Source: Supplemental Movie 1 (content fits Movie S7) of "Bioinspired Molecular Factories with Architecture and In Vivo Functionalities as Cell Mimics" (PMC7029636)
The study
The authors load human HepG2 liver carcinoma cells with synthetic nanocompartments, then add a vesiculation buffer that makes the plasma membrane bud off giant plasma membrane vesicles (GPMVs, about 2-20 µm). They test these as cell mimics.

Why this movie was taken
Donor cells were incubated with different polymersome concentrations (range 0.5-3 mg/mL) before vesiculation. Polymersomes are polymer vesicles about 190 nm across, here of PMOXA-PDMS-PMOXA. Red: the dye sulforhodamine B, loaded inside them. Green: Chol-PEG5000-FITC, a membrane-anchoring polymer (if the file is really Movie S1, red is dye-loaded DSPC liposomes and green is the membrane protein Lck-GFP). Confocal microscopy, 2 x 2 panels, probably one concentration each; which panel is which is not labelled. Donor cells may still be in view. 10 frames; interval not given. Scale bar 20 µm.

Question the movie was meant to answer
Where is the red signal relative to the vesicles, how does it behave over time, and does it differ between panels?

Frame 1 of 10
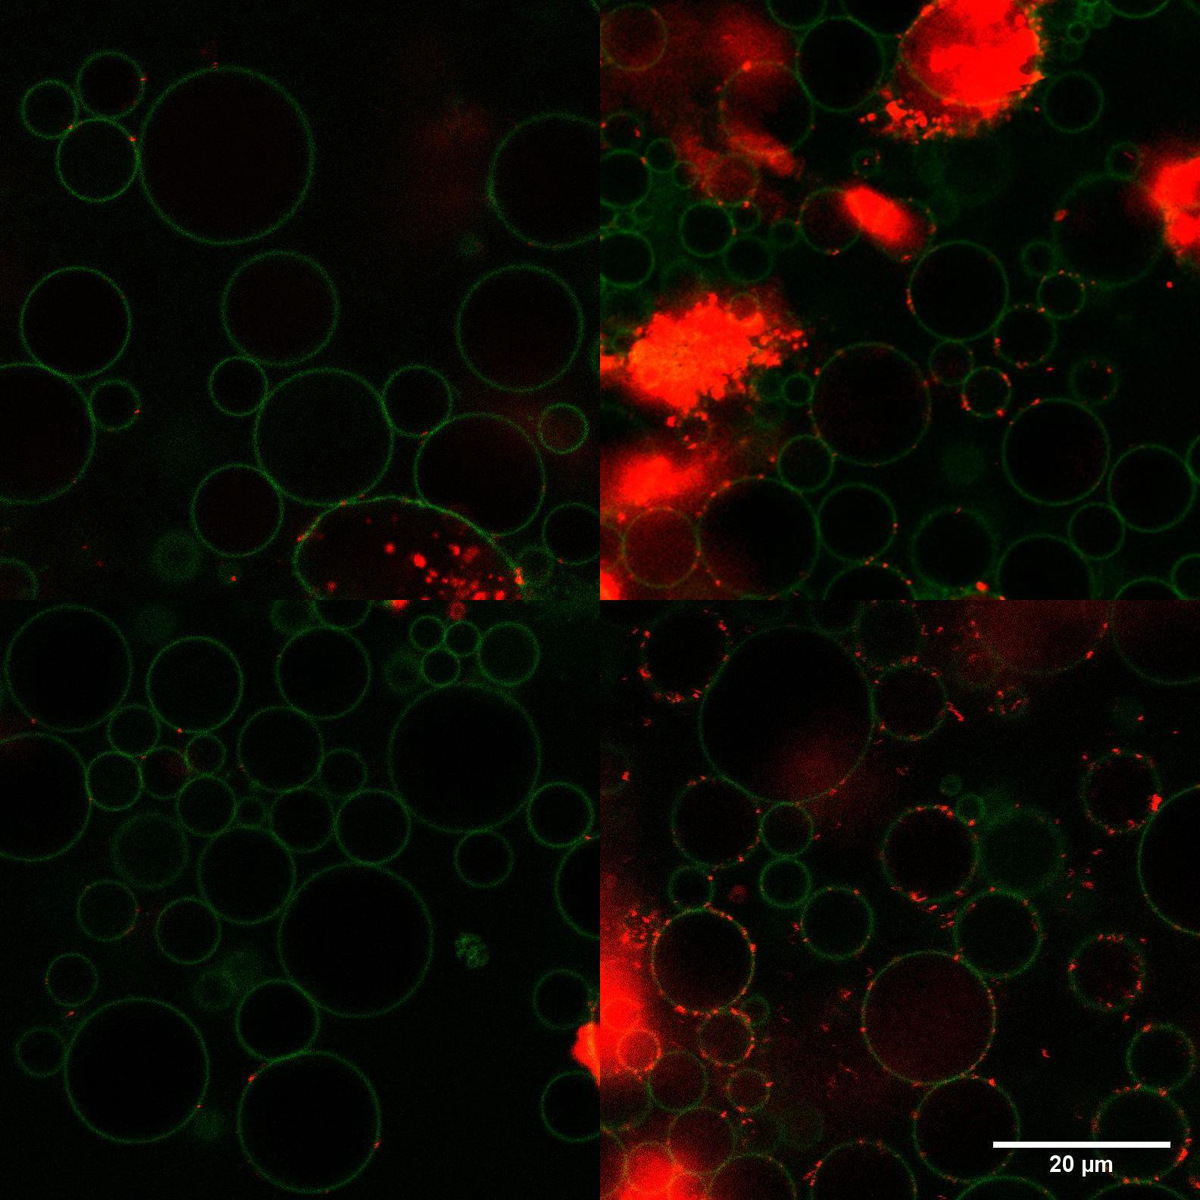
Giant plasma membrane vesicles form when vesiculation buffer loosens the plasma membrane from the cortical actin, letting blebs inflate and detach with cytosol but little of the cell's internal architecture. Here Chol-PEG-FITC, anchored by its cholesterol, outlines smooth, round membranes about 3 to 20 µm across, as expected for tension-dominated bilayers without a cortex. The experiment asks whether polymersomes given to the donor HepG2 cells pass into these vesicles, and whether dose changes the outcome.

The vesicles are already formed, but sulforhodamine B is mostly elsewhere: in intensely loaded donor cells or their remnants, where polymersomes have probably accumulated by endocytosis. One oval, membrane-bounded body holds many bright interior puncta and may be a donor cell rather than a vesicle. Vesicles cut sharply through their middle have no puncta in the lumen. Rim decoration is graded: dense in the panel with the scale bar, intermediate in the panel with most donor material, and sparse in the other two. This fits dose-dependent loading, though the doses are unlabelled and donor cells are unevenly distributed. Polymersomes at the rim could be bound outside or lie just inside; 190 nm particles cannot be assigned one by one at this resolution. Beside the loaded cells in the dense panel, a blurred vesicle about 4-5 µm wide is crowded with puncta across its face, either enclosed or on a cap cut obliquely. Short streaks suggest particles moving during the scan.

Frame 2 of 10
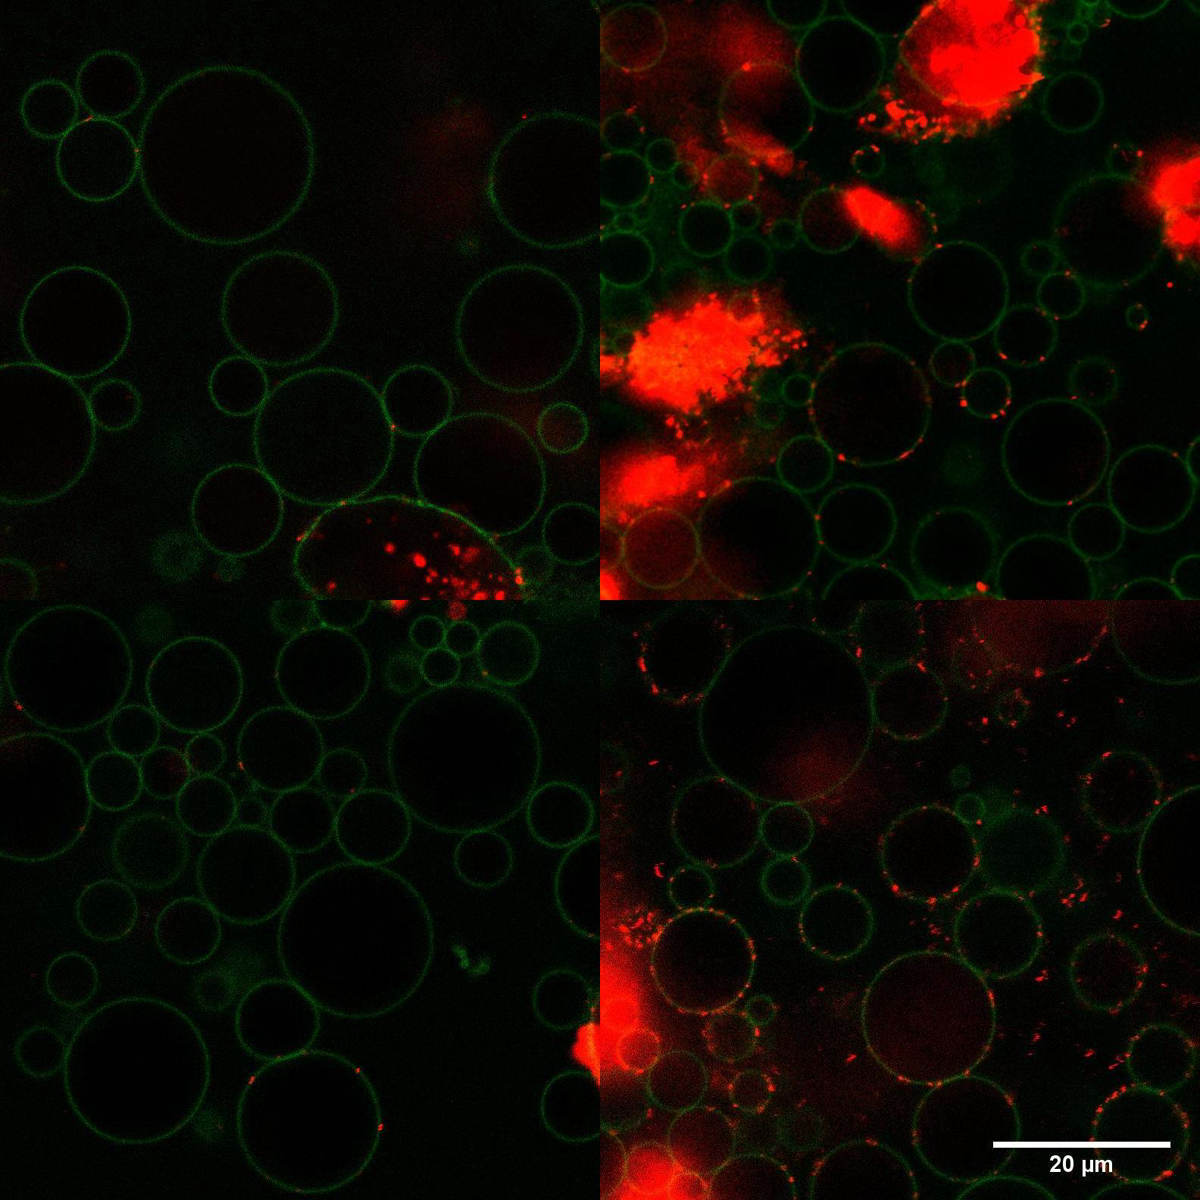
The polymersomes at the vesicle surfaces are mobile but stay associated with the membrane. In the most heavily decorated panel, the puncta around nearly every rim have rearranged so completely that single particles cannot be followed, while the vesicles themselves have hardly moved. This would fit particles held near a fluid bilayer that lacks an actin cortex to corral them, although exchange with the buffer or movement through the focal plane could also reshuffle the pattern. Polymersomes between vesicles also occupy new positions, as expected for Brownian motion of free 190 nm particles, which supports the earlier reading of the streaks as motion during the scan.

The large puncta in the oval body keep nearly the same arrangement, most of them within about 0.2 µm. Such confinement suggests cargo held in crowded cytoplasm, strengthening its identification as a donor cell. The holding compartment is open: endosomes or lysosomes are plausible, but in HeLa cells PMOXA-PDMS-PMOXA polymersomes no longer co-localised with early endosome or lysosome markers after 24 h (PMC5859287). Most vesicle lumens still lack clear puncta, and the few apparently inside small vesicles could lie on membrane above or below focus. Diffuse lumenal signal is steady, so no dye leakage is evident, and the difference in rim decoration between panels persists.

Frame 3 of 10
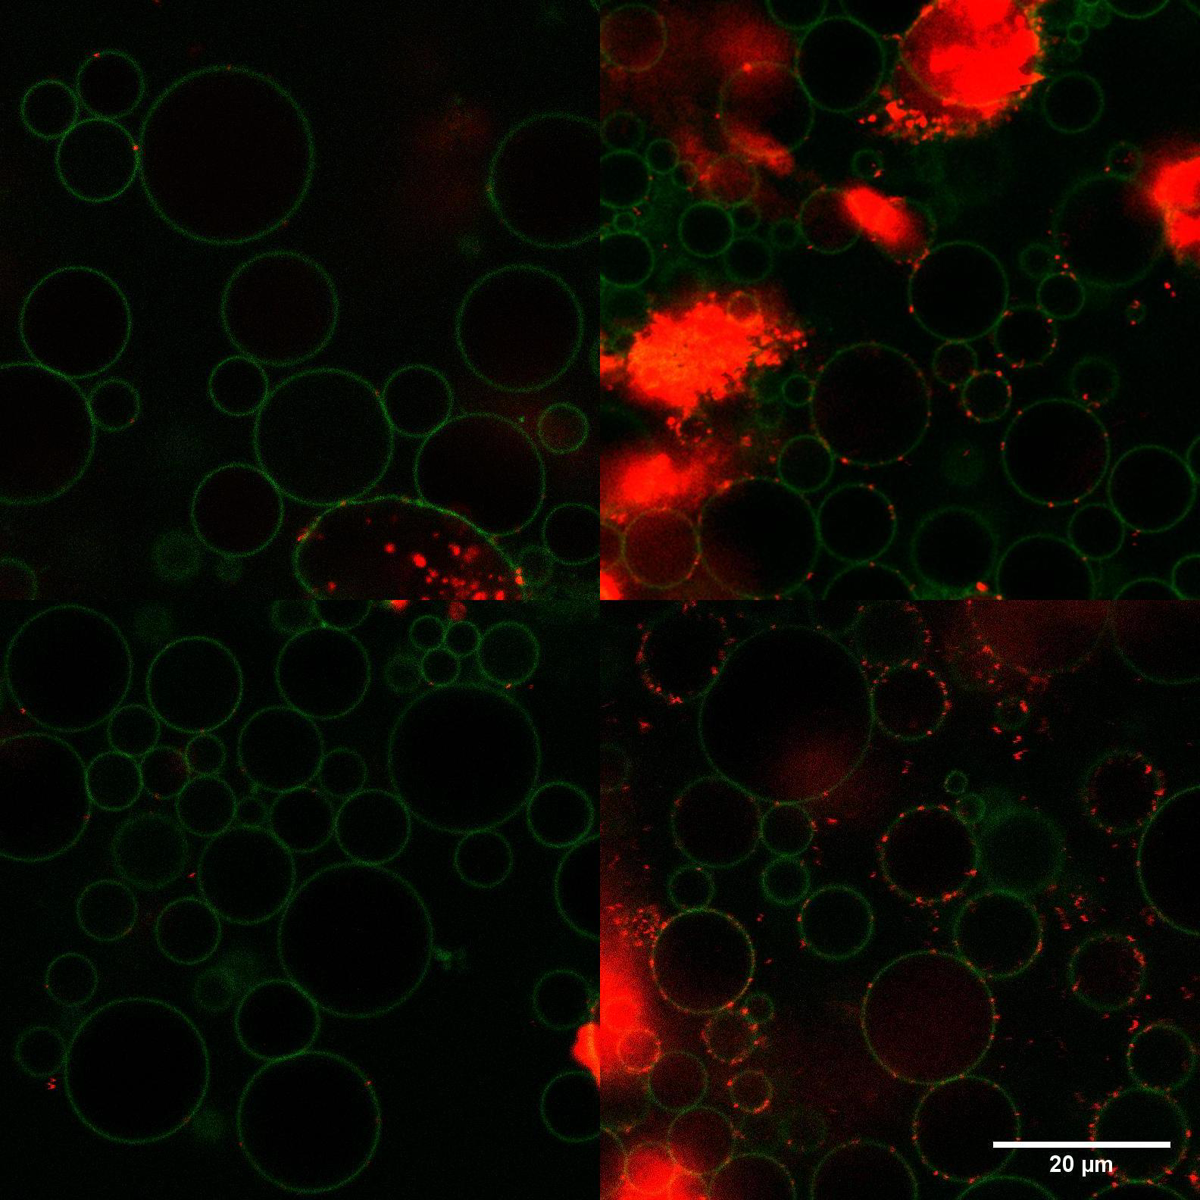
The polymersomes keep shuffling along the vesicle surfaces without filling the lumens. In the densely decorated panel, rim puncta again occupy new positions, yet heavily decorated vesicles stay decorated and the largest vesicle, in the same suspension, stays far sparser, with many of its puncta near contacts with neighbours. One sparse panel shows the same unevenness: a 16 µm vesicle has carried three to six rim puncta in each frame so far, while a 17 µm one nearby has none. Random collisions alone should spread particles more evenly, so vesicles probably differ in membrane affinity or in what they acquired at budding. Freely diffusing lumenal polymersomes should wander through the interior, so their persistence near the rim favours membrane association, with some exchange still possible.

In two vesicles with blurred rims, several puncta lie slightly inside the membrane signal. They could be on the inner face, but a membrane cut away from its equator would look similar, so the side remains unresolved. The other vesicles in the sparse panels show only isolated, shifting puncta, while those in the oval body stay put, consistent with cargo held in cytoplasm. No vesicle visibly buds, bursts or fuses.

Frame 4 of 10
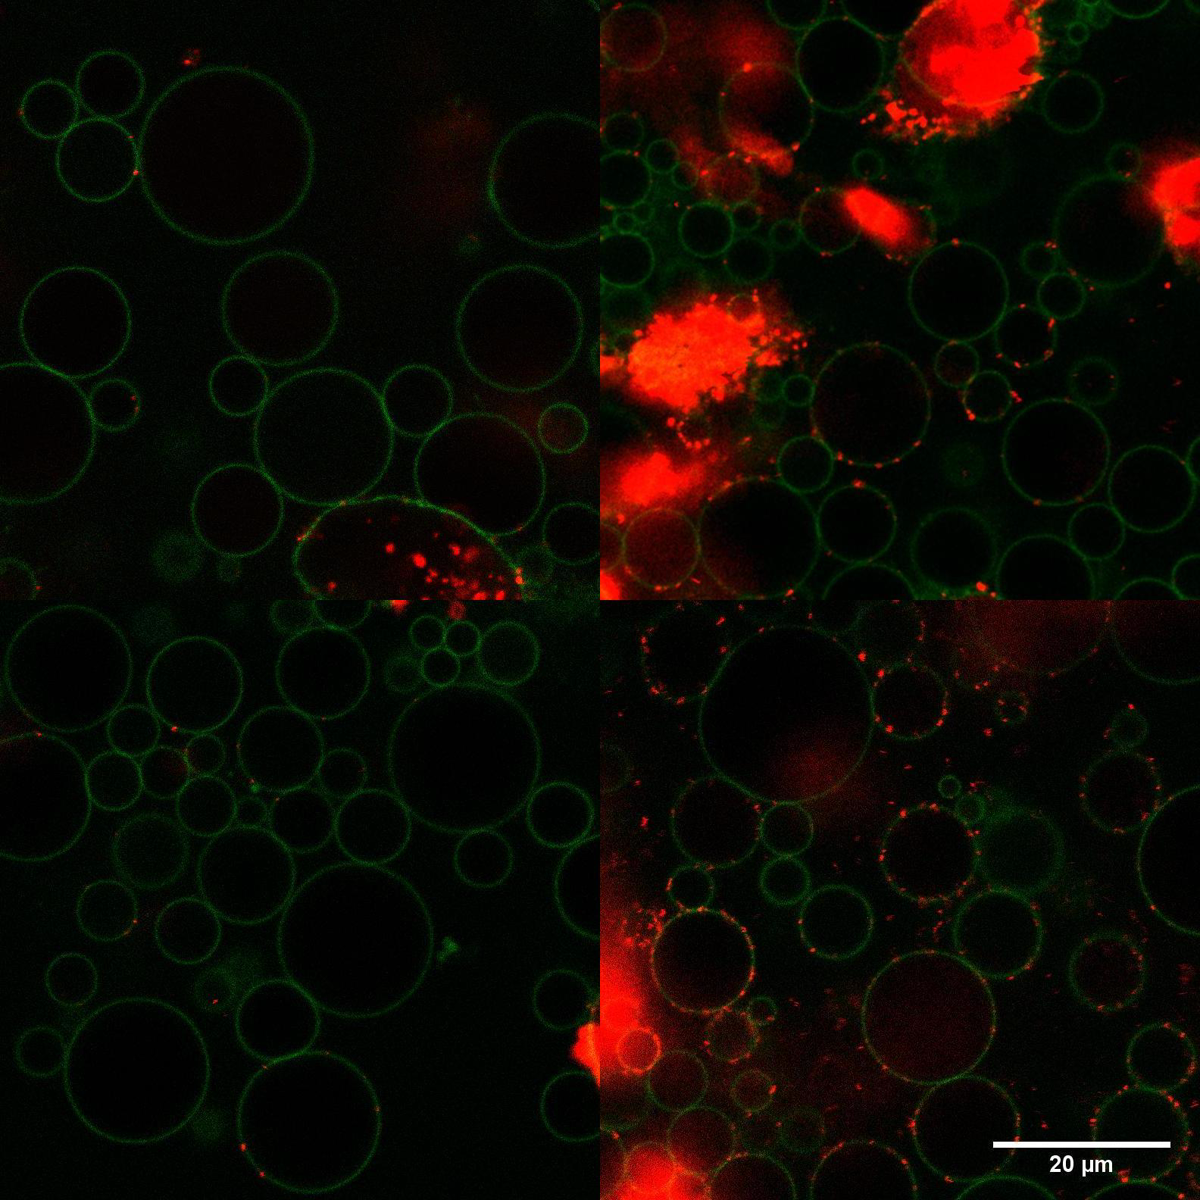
The polymersomes keep redistributing around the vesicles, while the lumens gain no clear population of free puncta. In the densely decorated panel, two vesicles at the side away from the loaded cells now show fewer bright rim particles, though many fainter ones remain. A loose cluster between vesicles has faded; it lay beside a faint, out-of-focus membrane, so it may have moved over that hidden vesicle or out of focus rather than dispersed in buffer. In a sparse panel, a bright punctum now sits at a previously unmarked stretch of rim. Exchange with the buffer would explain this, and would place at least some particles on the outer face, but sliding along the membrane or passing through focus could look the same.

One large vesicle in the dense panel keeps a uniform, faint sulforhodamine B haze that ends at its membrane, beside darker neighbours. At least three vesicles in a sparse panel hold a fainter, equally even haze. Such sharp boundaries favour lumenal dye over out-of-focus light. The dye was probably enclosed at budding from a donor cell with leaked or degraded polymersomes; no filling is visible here. A small vesicle now more distinct beside a larger one probably drifted into focus rather than budded.

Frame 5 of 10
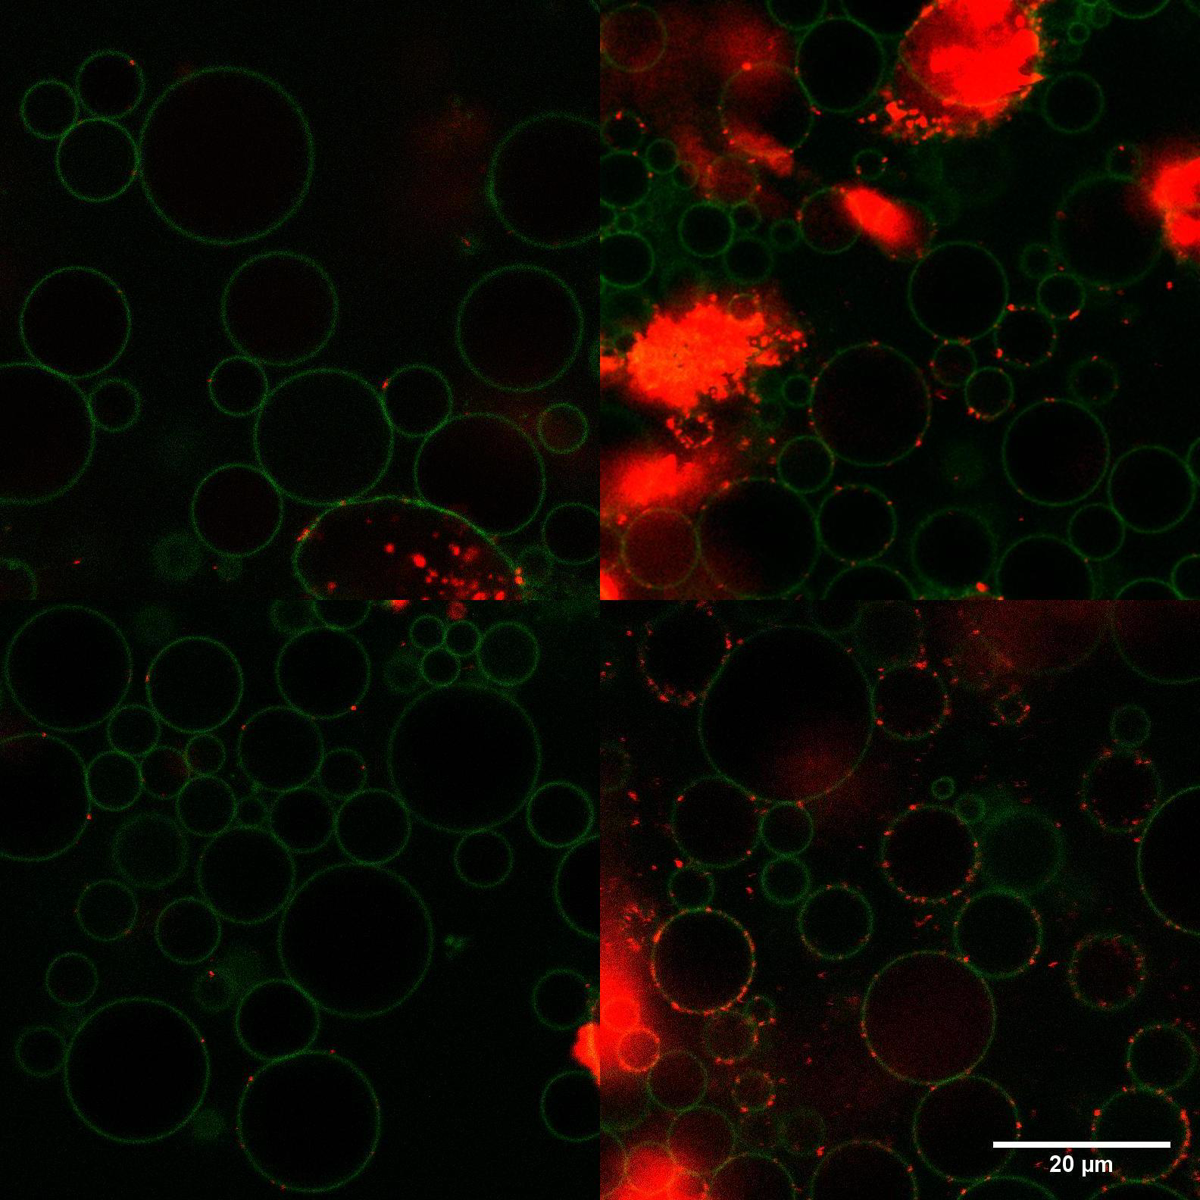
Polymersomes keep turning over positions on the membranes without a net shift into the lumens. In the densely decorated panel, one of the two vesicles that had lost bright rim puncta carries several again, and the other now shows more puncta than before, though mostly faint. The earlier loss therefore looks like fluctuation in brightness, clustering or focus rather than lasting detachment. In the sparse panels, individual puncta disappear from some rims and appear on others. So few particles cannot be followed from one frame to the next, so sliding, exchange with the buffer and passage through focus all remain possible.

Sulforhodamine B haze seems to have two origins. The uniformly hazy vesicles are unchanged and their signal still stops at the membrane, consistent with retained lumenal dye. In the largest, sparsely decorated vesicle, a patchy glow crosses the membrane and is probably out-of-focus light from a loaded body above or below. The oval body's larger puncta still barely move, unlike the polymersomes at vesicle rims, fitting cargo held inside a donor cell.

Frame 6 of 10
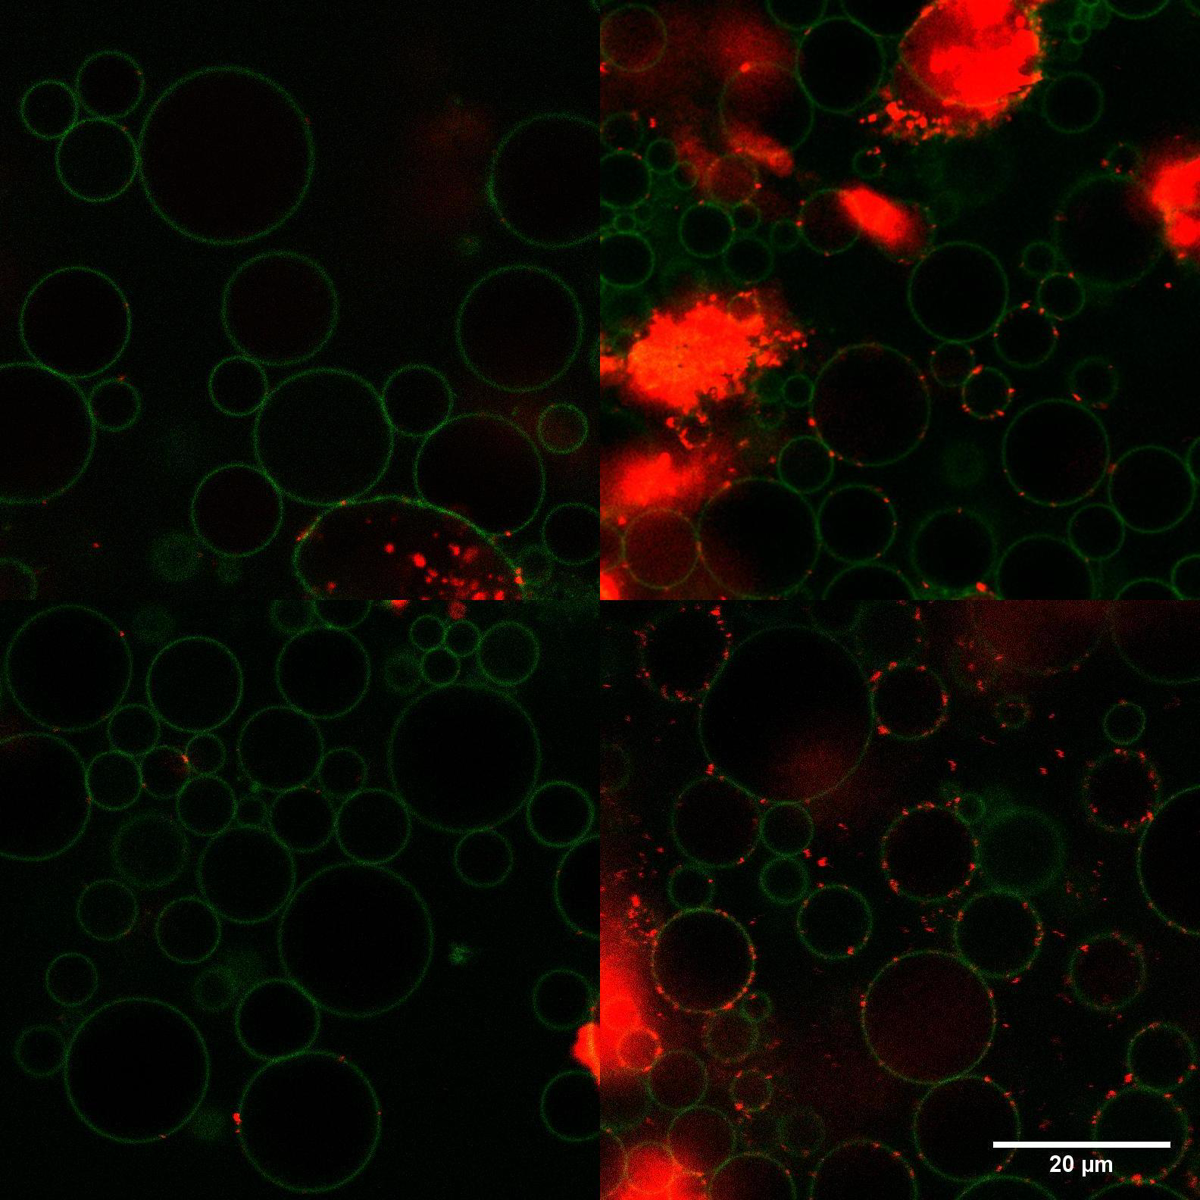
Polymersomes are still being redistributed between membranes and the surrounding buffer, with no accumulation in vesicle lumens. In the densely decorated panel, more puncta now lie between vesicles, many as short, jagged streaks that fit Brownian movement during the line scan, yet the decorated rims keep their coverage. The extra free particles therefore need not have come off these membranes; drift from the loaded cells or from other depths could supply them.

Several larger puncta sit at or just beyond the outer edge of the membrane, including beside the contact between a small decorated vesicle and the large, nearly bare one. This modestly favours outer-face binding for some particles, possibly as clusters, though blur prevents firm assignment. In a sparse panel, a bright punctum appears on a large vesicle's rim while others vanish, again fitting exchange or passage through focus. The hazy vesicle keeps its lumenal dye and the oval body its confined puncta, so neither shows visible leakage or release.

